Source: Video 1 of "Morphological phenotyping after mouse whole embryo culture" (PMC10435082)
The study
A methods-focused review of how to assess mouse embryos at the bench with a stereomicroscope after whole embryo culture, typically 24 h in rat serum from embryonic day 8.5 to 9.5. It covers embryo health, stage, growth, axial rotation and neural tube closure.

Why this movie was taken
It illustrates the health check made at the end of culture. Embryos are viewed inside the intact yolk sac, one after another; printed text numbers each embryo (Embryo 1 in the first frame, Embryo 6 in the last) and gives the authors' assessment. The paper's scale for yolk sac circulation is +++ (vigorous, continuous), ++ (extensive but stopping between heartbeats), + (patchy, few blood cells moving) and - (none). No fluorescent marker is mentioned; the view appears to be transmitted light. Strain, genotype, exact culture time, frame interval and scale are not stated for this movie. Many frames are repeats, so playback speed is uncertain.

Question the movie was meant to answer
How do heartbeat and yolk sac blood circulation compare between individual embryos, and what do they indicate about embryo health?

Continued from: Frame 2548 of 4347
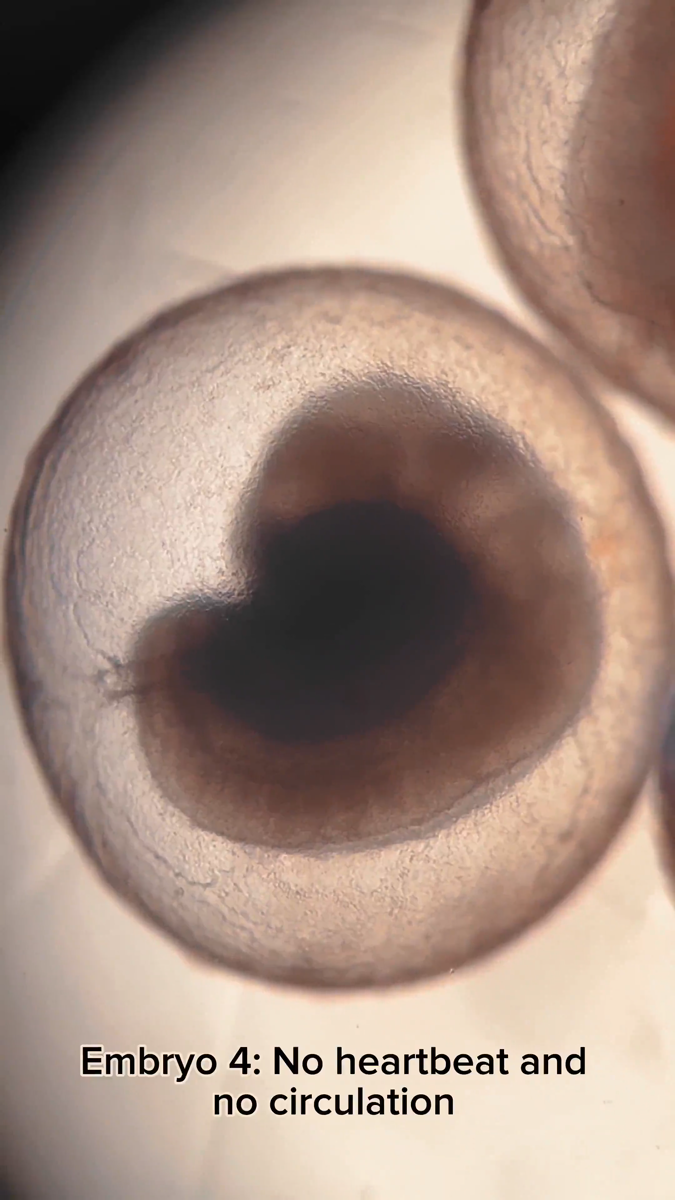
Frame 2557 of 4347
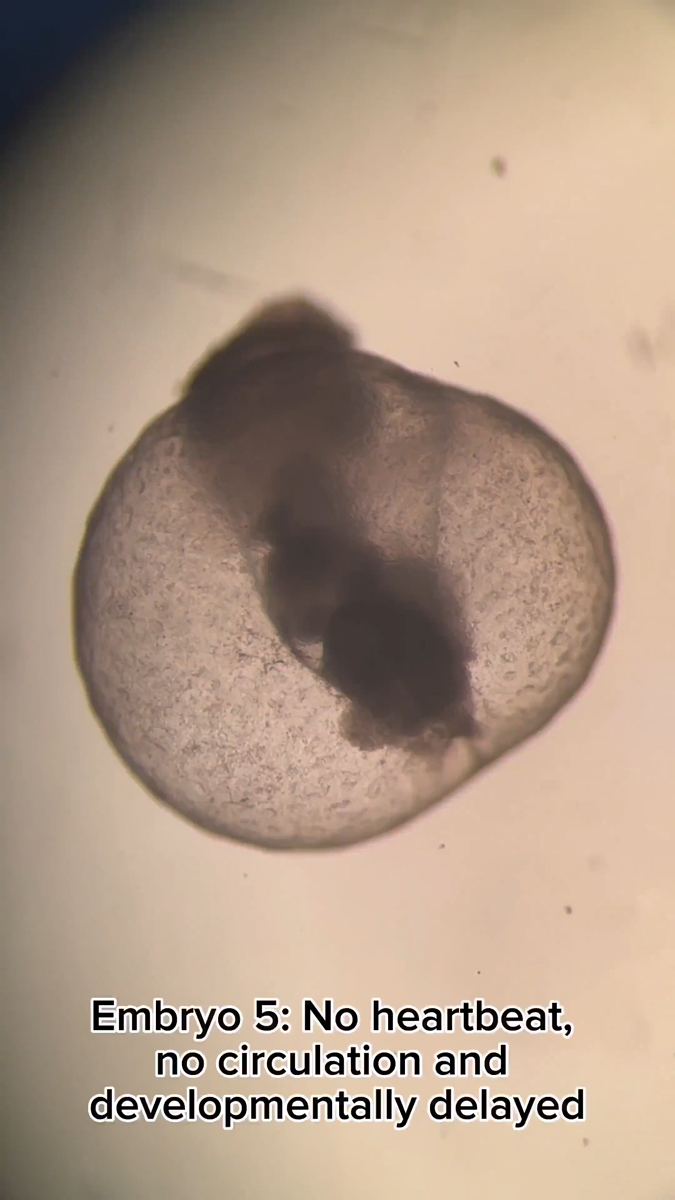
Embryo 4 stays still up to the cut, and embryo 5 is a different individual in which growth of the body, as well as circulation, has probably failed. Its body is a short, knobbly, opaque mass occupying little of the sac, without the recognisable curl of embryo 4. The authors call it developmentally delayed; the ragged outline at one end may also mean dying tissue. The dense cap protruding beyond the sac is probably the ectoplacental cone, and the pale sheet beside the body may be amnion or allantois.

The sac wall shows fine mottling but no blood-filled trunks, which could be endoderm texture or an unremodelled plexus. No haemoglobin-rich heart pool stands out, so few primitive red cells may have formed or entered the body. The sac, though dented, remains distended, suggesting that its endoderm can keep holding fluid while the embryo lags. Arrest before effective heart function, or early damage in culture, could both explain this; absence of a beat is untested here.

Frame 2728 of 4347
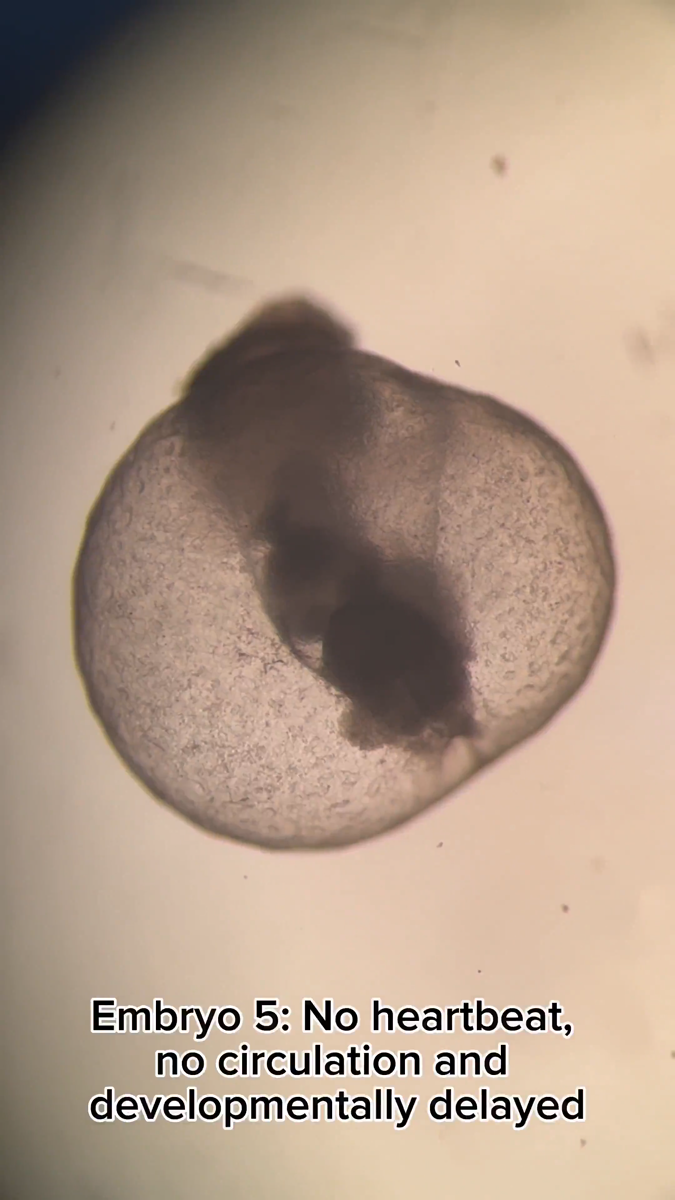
Embryo 5 shows no sign of pumping. Its knobbly body keeps the same outline and density throughout, and no blood pool appears, empties or refills, whereas the hearts of embryos 1 to 3 visibly changed over comparable or somewhat longer stretches. This supports the authors' "no heartbeat", although a weak twitch inside so opaque a body, or between the views, could be missed.

The fine mottling of the sac wall also keeps its pattern, so it is more likely fixed tissue, such as endoderm texture or an unperfused plexus, than blood cells in transit. The sac stays distended, so its wall still holds fluid. Stillness alone cannot tell whether the embryo arrested before its heart began to beat or lost a beat it once had; the short, poorly formed body makes the earlier arrest plausible.

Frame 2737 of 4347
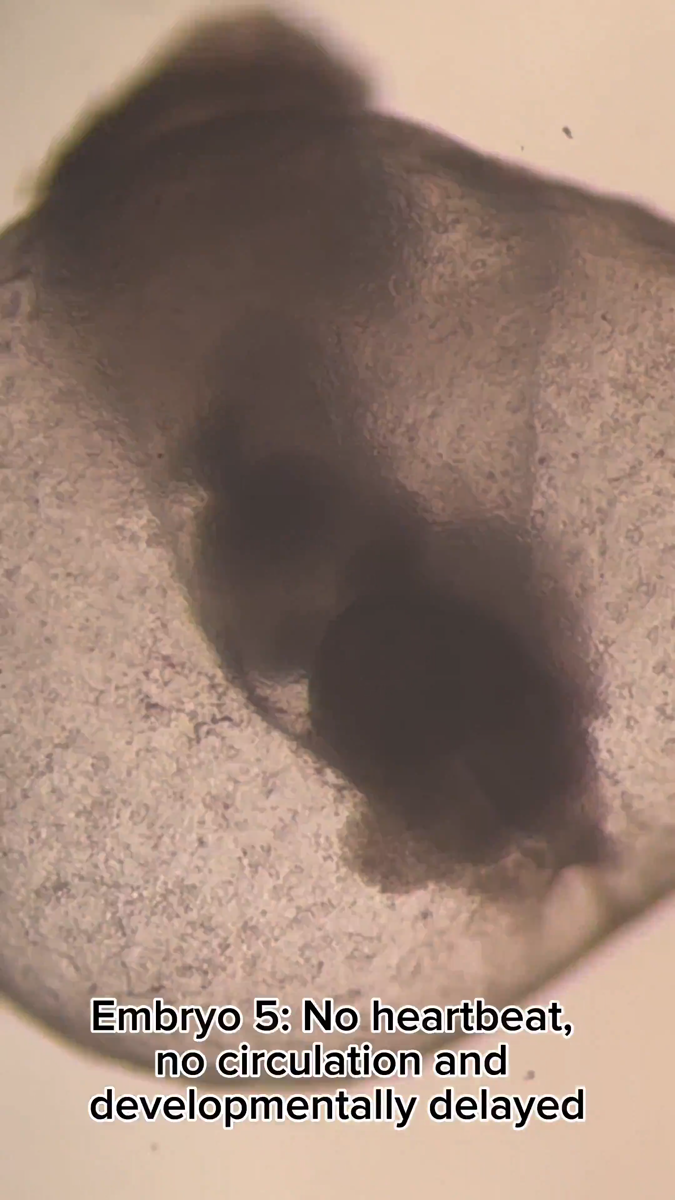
Embryo 5 itself does not visibly change: the view moves closer, so its larger appearance is magnification, not growth or swelling. No part of the body fills with blood or changes shape, though so short a stretch adds little to the case against a heartbeat.

The closer view does inform on the yolk sac. The mottling resolves into short, separate specks and small ring-like marks that do not join into a branching channel. They could be endoderm cells, outlines of an unremodelled plexus, or scattered blood cells, but trunk vessels like embryo 1's are not evident. In other studies, such trunks need flow to form, so their absence fits a sac that never received effective circulation.

A thin membrane follows one side of the body, probably amnion. The ragged fringe at the body's far end persists at this magnification, and may be loosened, dying cells or poorly organised tissue.

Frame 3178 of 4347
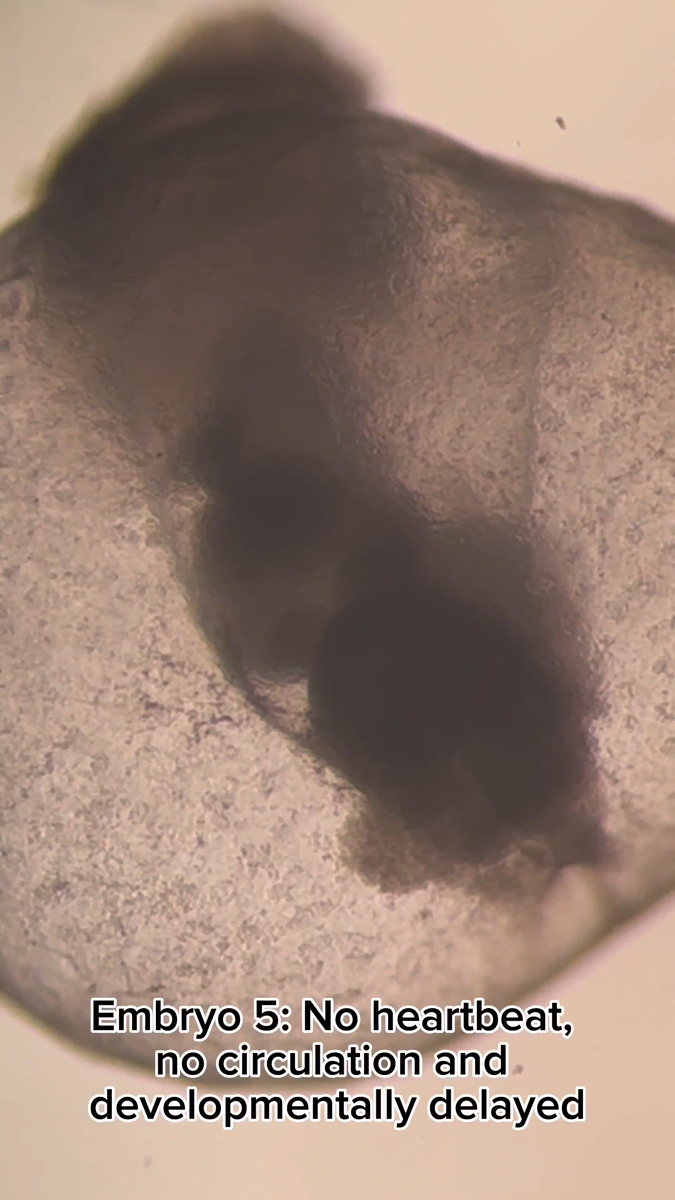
Embryo 5 shows no localised heartbeat over this longer, closer look, but the whole of it is rocked very slightly three times, about 165 frames apart. Body, bordering membrane, ragged fringe and sac wall shift sideways together, stay displaced for roughly 50 frames and return, while the probable ectoplacental cone appears to move much less. A contracting heart should deform one part of the body, and no part is seen to change shape or fill with blood. A push from outside, for example from medium movement or a beating neighbour out of view, would explain the rocking. Its rhythm resembles the slow beats of embryo 2, however, so a contraction hidden in the opaque body cannot be excluded. The frames therefore fit the authors' "no heartbeat" without proving it.

The specks and ring-like marks in the yolk sac wall hold their arrangement. If any are primitive red cells, they are not being carried along, which supports a circulation score of "-"; they could equally be endoderm cells or a fixed, unperfused plexus. The fringe sheds no visible cells, so if it is dying tissue, it is not visibly breaking up on this timescale.

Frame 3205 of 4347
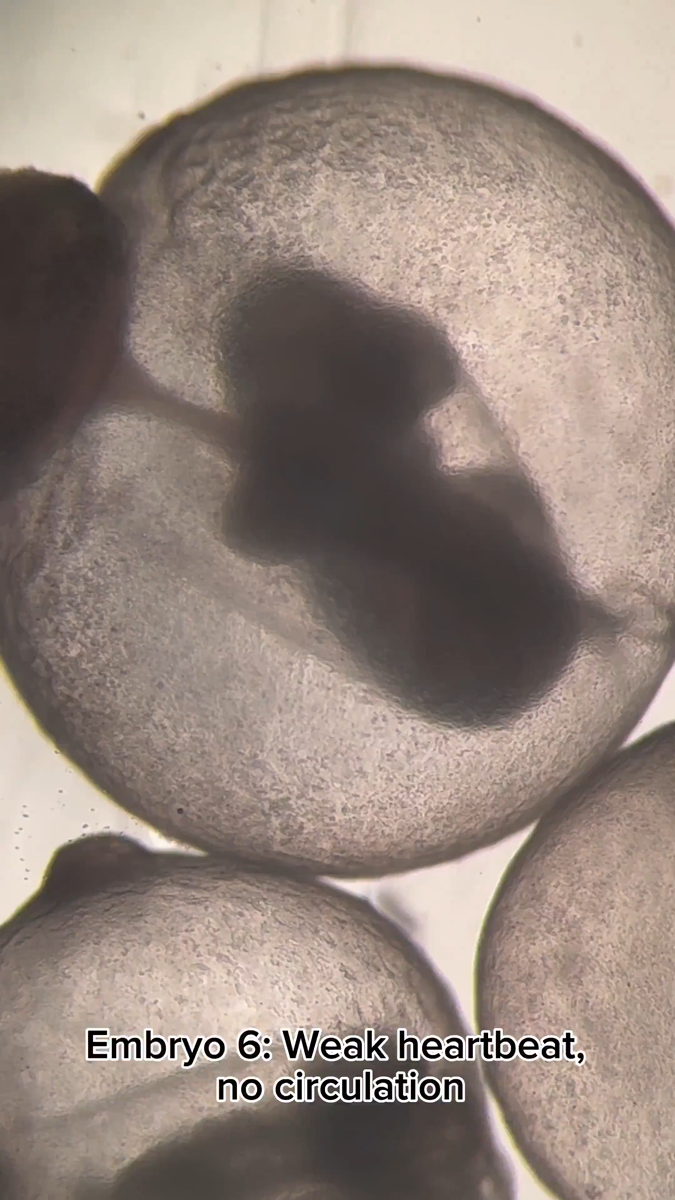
Embryo 5 stays still up to the cut. Embryo 6 is a different individual, whose heart, by the authors' reading, still beats weakly without driving circulation (-). Cardiomyocytes can contract rhythmically before or without moving blood, so a beat shows living, excitable muscle but not an effective pump. Force may be too low, the heart tube or vessels may be discontinuous, or few primitive red cells may have entered the vessels.

The yolk sac fits absent circulation: its wall is finely granular, with no blood-filled trunks, and the opaque body shows no haemoglobin-rich heart pool. The body is nevertheless larger within its sac and more clearly lobed than embryo 5's, so morphogenesis probably went further. A stalk joins it to the dense mass at the sac's edge, probably the allantois reaching the ectoplacental cone, although a vitelline connection is possible. The membrane bridging two lobes is probably amnion. The sac remains round and distended. The few views since the cut show no beat, but are too brief to test it.

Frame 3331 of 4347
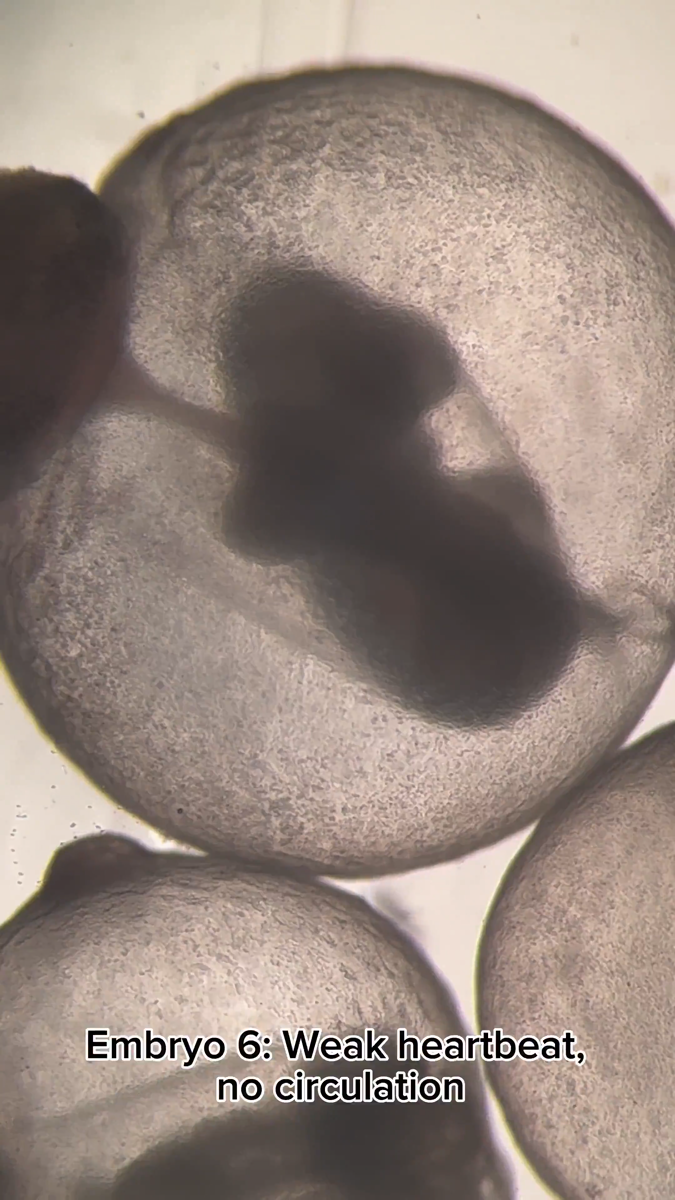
Embryo 6's heart contracts weakly. Late in the interval the thinner lobe under the bridging membrane abruptly changes shape: its side against the membrane bulges slightly outward, then its side facing the small gap draws in, and it is still contracted in the current frame. The movement is only about 2-3% of the lobe's width. The body's other parts, the stalk to the probable ectoplacental cone and the sac wall do not share it, so drift cannot explain it. This identifies the thinner lobe as the probable heart and supports the authors' "weak heartbeat".

No blood-filled channel appears in the sac wall, whose fine granularity holds its pattern, so the frames also fit "no circulation". In embryos 1 to 3, haemoglobin made the beat visible as a chamber emptied. Here the wall moves without any such change, as expected of a heart that holds few primitive red cells or shortens too little to eject them. The sac stays distended, which, as in embryos 4 and 5, does not indicate a working circulation.

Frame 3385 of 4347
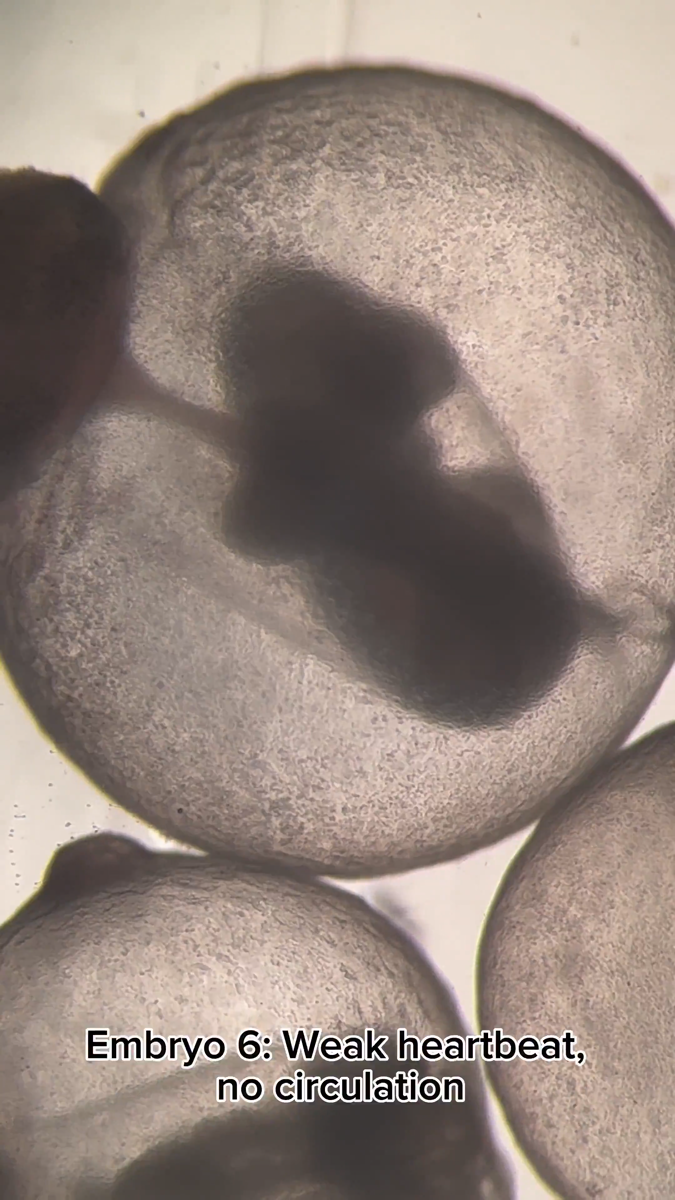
Embryo 6's probable heart relaxes: the thinner lobe under the bridging membrane, contracted at the start, eases back almost to its resting outline by the current frame. A quick contraction followed by gradual return is what living cardiomyocytes do as calcium is released and then cleared, and it argues against a passive jolt, because the neighbouring stalk and sac wall keep still.

No blood pool appears in the lobe during this relaxation, so it is not visibly drawing in red cells from upstream as the chambers of embryos 1 to 3 did. A faint warm patch within the larger body lobe keeps its place and strength. It may be a few primitive red cells, or simply thinner tissue; if it is blood, it is not visibly filling or emptying a chamber. The unchanged yolk sac wall remains without filled trunks, so the muscle works but still drives no visible circulation.

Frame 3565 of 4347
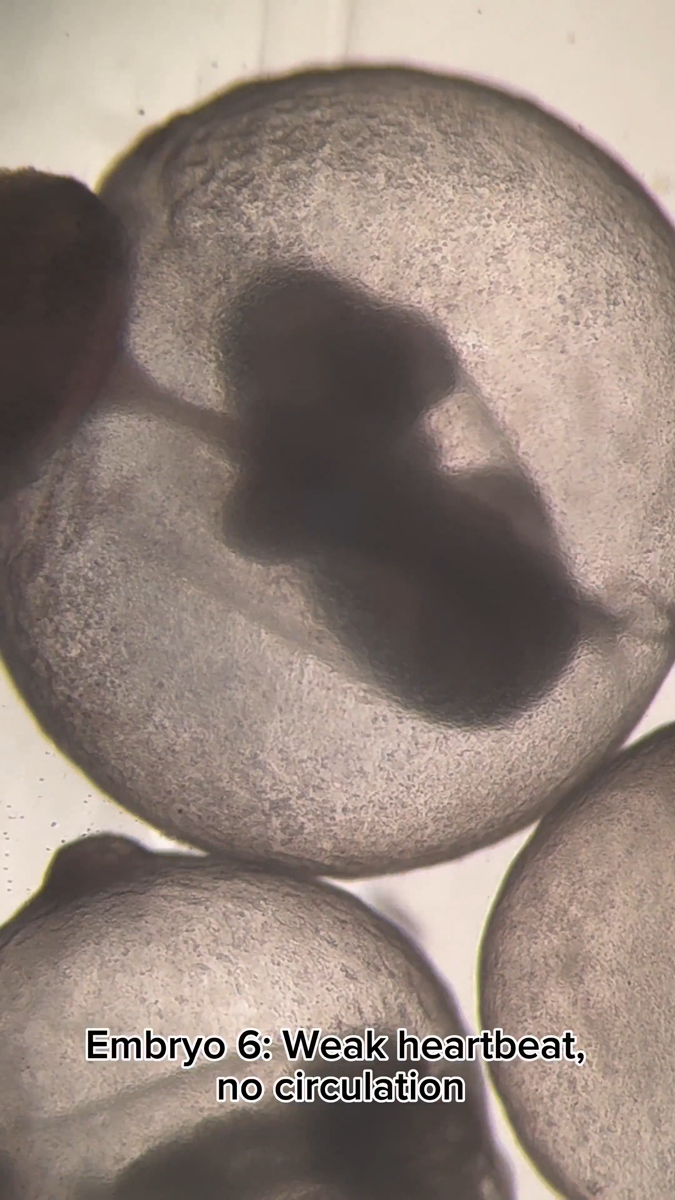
Embryo 6's probable heart beats again. The thinner lobe under the bridging membrane rests for most of the interval, then contracts about 190 frames after its first beat with the same small outward bulge and inward draw, holds for some 50 frames and is almost relaxed in the current frame. Repetition with the same shape and place makes a true, slow heartbeat far more likely than a chance movement. The spacing is close to embryo 2's, but there each beat visibly moved blood and here it does not.

The faint warm patch in the larger lobe keeps its strength through the beat, so if it holds red cells, they are not being expelled. The body's far end tapers into a short strand reaching the sac wall, perhaps where amnion and yolk sac meet, or a vitelline connection. It carries no obvious column of primitive red cells and does not pulse with the beat. The sac wall's granularity also keeps its pattern, which strengthens the "-" circulation score.

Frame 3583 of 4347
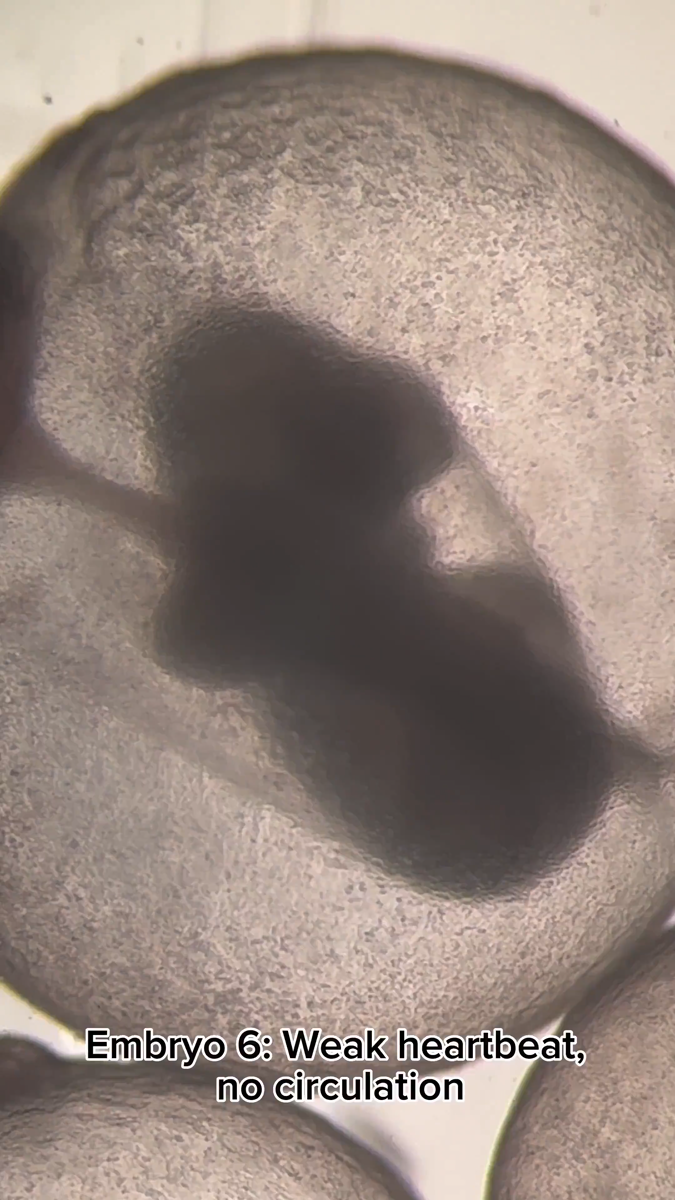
Embryo 6 does not visibly change: the view moves closer, so its larger body is magnification, not growth. The probable heart, the thinner lobe under the bridging membrane, is in the rest that follows its last beat.

The closer view sharpens the case for absent circulation. The yolk sac wall shows scattered specks and, near the probable ectoplacental cone, coarser wrinkling, but no branching, blood-filled trunk. The specks could be endoderm cells or isolated primitive red cells. Either would fit a plexus that has not been remodelled by flow, much as in embryo 5. The stalk has a slightly warm tint, which might be some blood or simply thick allantoic tissue, and nothing is seen moving along it.

The heart lobe is now easier to inspect. It remains translucent without a dense haemoglobin pool, so it probably holds little blood, and its beat shows only as movement of its wall.

